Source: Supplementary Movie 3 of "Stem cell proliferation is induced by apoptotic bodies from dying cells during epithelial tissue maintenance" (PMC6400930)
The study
The authors kill a subset of basal epithelial stem cells in the tail fin epidermis of living zebrafish larvae and film what the dying cells and the remaining cells do. A GAL4 line (zc1036a) drives nitroreductase fused to mCherry in many, but not all, p63-positive basal cells; adding the prodrug metronidazole at 4 days post-fertilization triggers apoptosis in the cells that express it.

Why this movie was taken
To follow individual basal cells after death was induced and the prodrug washed out. Single panel, maximum intensity confocal projection. Green is p63:EGFP, marking p63-positive basal stem cells; magenta is nitroreductase-mCherry, marking cells targeted for death and material derived from them. The legend gives one image every 12 min for 9 h, but this file has only about 9 frames, so it may be a subset and the real time per frame is uncertain. No clock is printed. The scale bar is unlabelled; the matching figure panels use 5 µm.

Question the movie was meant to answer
What do individual green cells, and the magenta material near or in them, do over time after induced cell death?

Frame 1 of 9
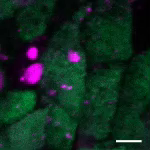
The larval tail fin is covered by a bilayered epidermis: flat periderm cells face the water, and beneath them p63-positive basal stem cells sit on the basement membrane, divide, and keep the barrier supplied. Because nitroreductase is expressed in only some basal cells, metronidazole is turned into a toxin there and sets off apoptosis, while neighbours lacking the enzyme survive. The film asks what the survivors do with the corpses. Professional phagocytes could take them, they could be extruded, or the basal cells could engulf and digest them, and clearance might in turn influence stem cell division.

Death is already advanced. The nitroreductase-mCherry has condensed into two large, rounded, intensely fluorescent bodies in an EGFP-poor gap between basal cells, as expected for a cell that has shrunk and fragmented. Around it, the p63:EGFP cells remain closely packed and polygonal, so the sheet still looks largely intact. The large basal cell bordering the gap overlaps a smaller mCherry body near its far edge and several fainter specks, and other cells carry specks too. These are probably engulfed apoptotic fragments, some perhaps already being broken down, but a projection cannot separate material inside a cell from material above or below it, and weak residual expression could explain some specks.

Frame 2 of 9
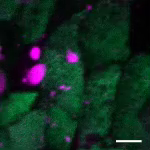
The corpse has not been cleared over this interval, but it and its neighbour are drawing slightly closer together. The two large mCherry bodies keep their size and brightness while shifting toward the large basal cell, whose far border moves the opposite way, so the cell looks a little narrower and the bigger body now abuts its edge. The brightly p63:EGFP-positive cell below the gap changes from a blunt to a pointed corner directed along the underside of the corpse. Survivors may be starting to spread into the space the dying cell left, or reaching for the corpse, but the shifts are small (under a micrometre if the bar is 5 µm) and tissue relaxation could explain them.

Inside the large cell's outline, the smaller mCherry body and the paired specks move with the cell and persist. That modestly supports their being engulfed cargo, though material stuck to its surface would move similarly. No digestion is evident yet.

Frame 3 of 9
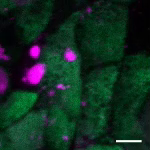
The sheet appears to be contracting gently around the dying cell's gap, while the corpse itself remains uncleared. The basal cells on the far side of the large cell shift toward the gap by roughly half a micrometre (if the bar is 5 µm), mCherry debris on the opposite side moves inward, and the two large bodies barely move. Converging motion is hard to explain by drift alone; neighbours probably spread or are pulled into space lost by the shrunken cell. The large p63:EGFP cell now shows a clearer tapered extension away from the corpse, so it is not simply reaching for it. The brighter cell's pointed corner has rounded again, weakening my earlier suggestion that it was reaching under the corpse.

The large cell's mCherry body again travels with its border, still bright, fitting retained cargo. One of the paired specks fades beside its brighter partner, which could be degradation, merging or a change in orientation.

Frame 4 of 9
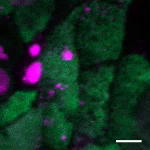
The survivors keep closing in on the dying cell's gap, and the corpse turns and is displaced rather than being consumed. The large p63:EGFP cell and the basal cells beyond it again shift toward the gap by about 0.4-0.8 µm (if the bar is 5 µm). The larger apoptotic body's facing side retreats with that cell's border, and its long axis swings by roughly 15-20 degrees while its short axis stays the same, so it has rotated rather than been squeezed thinner. Neighbours may be nudging it as they spread, but the movie reports no force. Its mCherry remains bright, and I see no engulfment of it.

The smaller mCherry body again moves with its host cell, now rounder with a faint knob beside it, perhaps a shedding fragment or a separate vesicle. The nearby specks resolve into a cluster of three, including the partner I thought was fading, so that apparent loss was not clear degradation. The cluster fits phagosomal cargo breaking up, but vesicles simply moving apart would look the same.

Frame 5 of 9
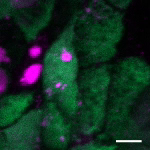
The large basal cell is drawing itself into a compact, smooth-edged teardrop while the tissue beyond it goes on converging. Its broad upper part pulls in to a narrow taper, and an EGFP-poor strip now separates it from the larger apoptotic body. The basal cells on its far side still advance toward the gap by about 0.6-1 µm (if the bar is 5 µm), some 3 µm since the start, so closure continues there; only the bright neighbour below clearly backs away, widening the cleft between them. The compacting cell's p63:EGFP rises by about a third, more than in its neighbours, and its faint diffuse mCherry rises too, as expected if cytoplasm gathers into a thicker cell. This could be recoil after losing a neighbour or early rounding before division; no mitotic figure is visible. The diffuse mCherry, absent from cells with as much EGFP, suggests this survivor weakly expresses the enzyme or has released some cargo into its cytoplasm.

The corpse tilts back and elongates without close contact, so neighbour pressure is a weak explanation for its shape changes. The large cell keeps its bright mCherry body, with the knob still attached, and its speck cluster. A dimmer patch that lay in an EGFP-poor area now sits inside the cell's outline and looks paler, which fits engulfed, degrading debris but could be overlap.

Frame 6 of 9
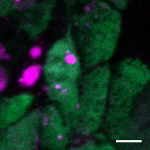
The large basal cell now looks well into mitosis, which strengthens the rounding-for-mitosis reading over simple recoil. Its tapered upper end has collapsed into a rounded dome with a thin trailing thread, like the retraction fibres that cells leave as they round up. Its p63:EGFP, nearly even before, now shows two dim bands across the long axis, about 4 µm apart if the bar is 5 µm, with a brighter zone between them. Condensed chromosomes exclude soluble EGFP, so these bands could be two separating chromosome sets, as in anaphase. Without a DNA marker, vacuoles or uneven thickness remain possible; a furrow between the bands would be the test.

The cell keeps its bright mCherry body, near the upper band, and specks below the lower one, so division could split this cargo between daughters. The paler patch I placed inside its outline now lies outside the border, so that was probably overlap rather than engulfed, degrading debris. The neighbouring corpse remains bright and uncleared.

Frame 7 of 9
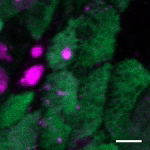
The large basal cell has divided, which supports reading the two dim bands as separating chromosomes. A dark cleft now runs where the brighter zone between them lay, splitting the p63:EGFP cell into two daughters, so a stem cell next to a corpse, apparently carrying apoptotic debris, completed mitosis. The dim bands are gone, as expected once nuclei re-form and EGFP re-enters them. The upper daughter is already broadening along the path of the former thread, consistent with respreading along retraction fibres.

The division shares the mCherry material unequally: the upper daughter receives the single bright body, now nearer its middle with the knob no longer distinct, while the lower one keeps the small specks. Staying with the cell through rounding and cleavage strengthens the case for internal cargo, though a projection still cannot prove it. The body remains bright, so digestion is not evident, and the two corpse fragments outside persist. Whether engulfment stimulated this division cannot be judged from one cell.

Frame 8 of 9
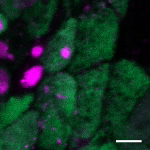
The two daughters are leaving their rounded mitotic shape and respreading, as basal cells do when they rebuild adhesions after division. The upper daughter stretches into a long wedge, its tip following the former thread's path and its base reaching the larger apoptotic body's edge. The lower daughter extends a faint p63:EGFP margin further toward the same gap, probably thin, flattening cytoplasm. Division and respreading are thus starting to cover space beside the dead cell, although the corpse fragments remain bright and uncleared.

The upper daughter keeps its single mCherry body, which holds its position relative to the cell's borders while the outline changes, as retained cargo would. The lower one keeps its specks. Cargo thus persists after division without clear digestion. The bright neighbour below becomes notched facing the corpse, but I see no engulfing cup. At the field's edge, an mCherry body enters view within the EGFP-rich rim of a cell whose margin was just visible before. It resembles engulfed debris, but it came in with its cell, so uptake was not witnessed.

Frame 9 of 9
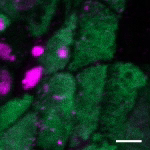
The daughters continue settling into the sheet as interphase cells. The upper one broadens toward the gap, its p63:EGFP margin now meeting the smaller apoptotic body as well as the larger, while its far end thins to a narrow process. The lower daughter spreads into a fuller dome. Neither shows a cup around the corpse fragments, which stay bright and uncleared, and the bright neighbour's notch has partly filled, so it was probably ordinary edge movement.

The upper daughter's mCherry body shifts with the cell, keeping its relative position, and shows a smaller intense core and paler rim; its total mCherry drops by about a quarter in this interval. The smaller fragment outside brightens slightly over the same interval, so bleaching is unlikely; early phagosomal breakdown is possible, but one frame cannot exclude a shift in depth. The lower daughter's specks persist. A cell near the tissue edge shows a new round EGFP-free hole without mCherry, perhaps a vacuole.

Overall, a stem cell apparently carrying debris divided, and its daughters kept that cargo. Uptake itself was never seen, and one division cannot show that engulfment caused it.

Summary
The larval fin's basal stem cells maintain the epidermis, so after some die by nitroreductase-induced apoptosis, the survivors must deal with debris and lost cover. Time per frame is uncertain: about 12 min if frames are consecutive, about an hour if they span 9 h.

In frame 1, a dying cell has already condensed into bright mCherry bodies, and a neighbouring p63:EGFP cell appears to carry a smaller body and specks. Through frames 2-5, cells on its far side converge on the gap by about 3 µm in all (if the bar is 5 µm), then slow. By frame 5 the neighbour compacts. In frame 6 it is rounded above, with two EGFP-poor bands, probably separating chromosomes, and by frame 7 a cleft splits it midway between them into two daughters. One keeps the mCherry body, the other the specks. In frames 8-9 both respread, and the upper daughter reaches the apoptotic bodies' edges. These bodies remain uncleared, while the retained one ends about a third dimmer than it began, mostly in the last interval. Division and respreading thus cover space beside the corpse.

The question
This movie answers it partly. One basal cell carries mCherry material through frames 1-5, divides in frames 5-7, and passes it to both daughters, which keep it through frame 9. The body keeps its relative place through division, and EGFP is dimmer where it lies, as if it displaces cytoplasm. Engulfed cargo is therefore the likely reading, although a projection cannot prove it. The material was present from the start, so uptake was not seen here; in the companion engulfment movie, basal cytoplasm comes to enclose similar bodies. Digestion is only hinted at by the late fading. Bleaching is a poor explanation, because the smaller outside fragment brightens slightly as the retained body fades, but a change in depth remains possible. Whether engulfment prompted division cannot be told from one cell.

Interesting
First, the dividing cell shares its debris unequally, the large body going to one daughter and the specks to the other. This could give sisters different digestive loads and later behaviour, or simply reflect where cargo lay. The unequal split is fairly certain, its consequence a guess. Tracking many sister pairs with membrane and lysosome markers would test it.

Second, the mCherry bodies outside show almost no EGFP, although targeted cells should be p63-positive. This is not a general feature of dying cells: most bodies in the companion movie are rich in EGFP, though at least one is poor in it. Patchy EGFP expression or leakage could explain it; acid quenching, which dims GFP but spares mCherry in lysosomes (PMC6961211), would require these bodies to be in an acidic compartment. Conversely, the dividing cell has faint diffuse mCherry that other EGFP cells lack, so it may itself express a little nitroreductase or have released cargo. Some specks could then be its own material. Filming from before death with an acid-resistant green reporter and a pH sensor would separate these.

Third, large corpse fragments persist beside living cells that appear to hold smaller debris. Size alone is a weak explanation, since a basal cell in the companion movie encloses a body that fills a large part of it. Missing "eat-me" signals, or too little time, might limit uptake; I am unsure. Annexin V labelling and z-resolved membrane imaging, relating uptake to fragment size, would test this.

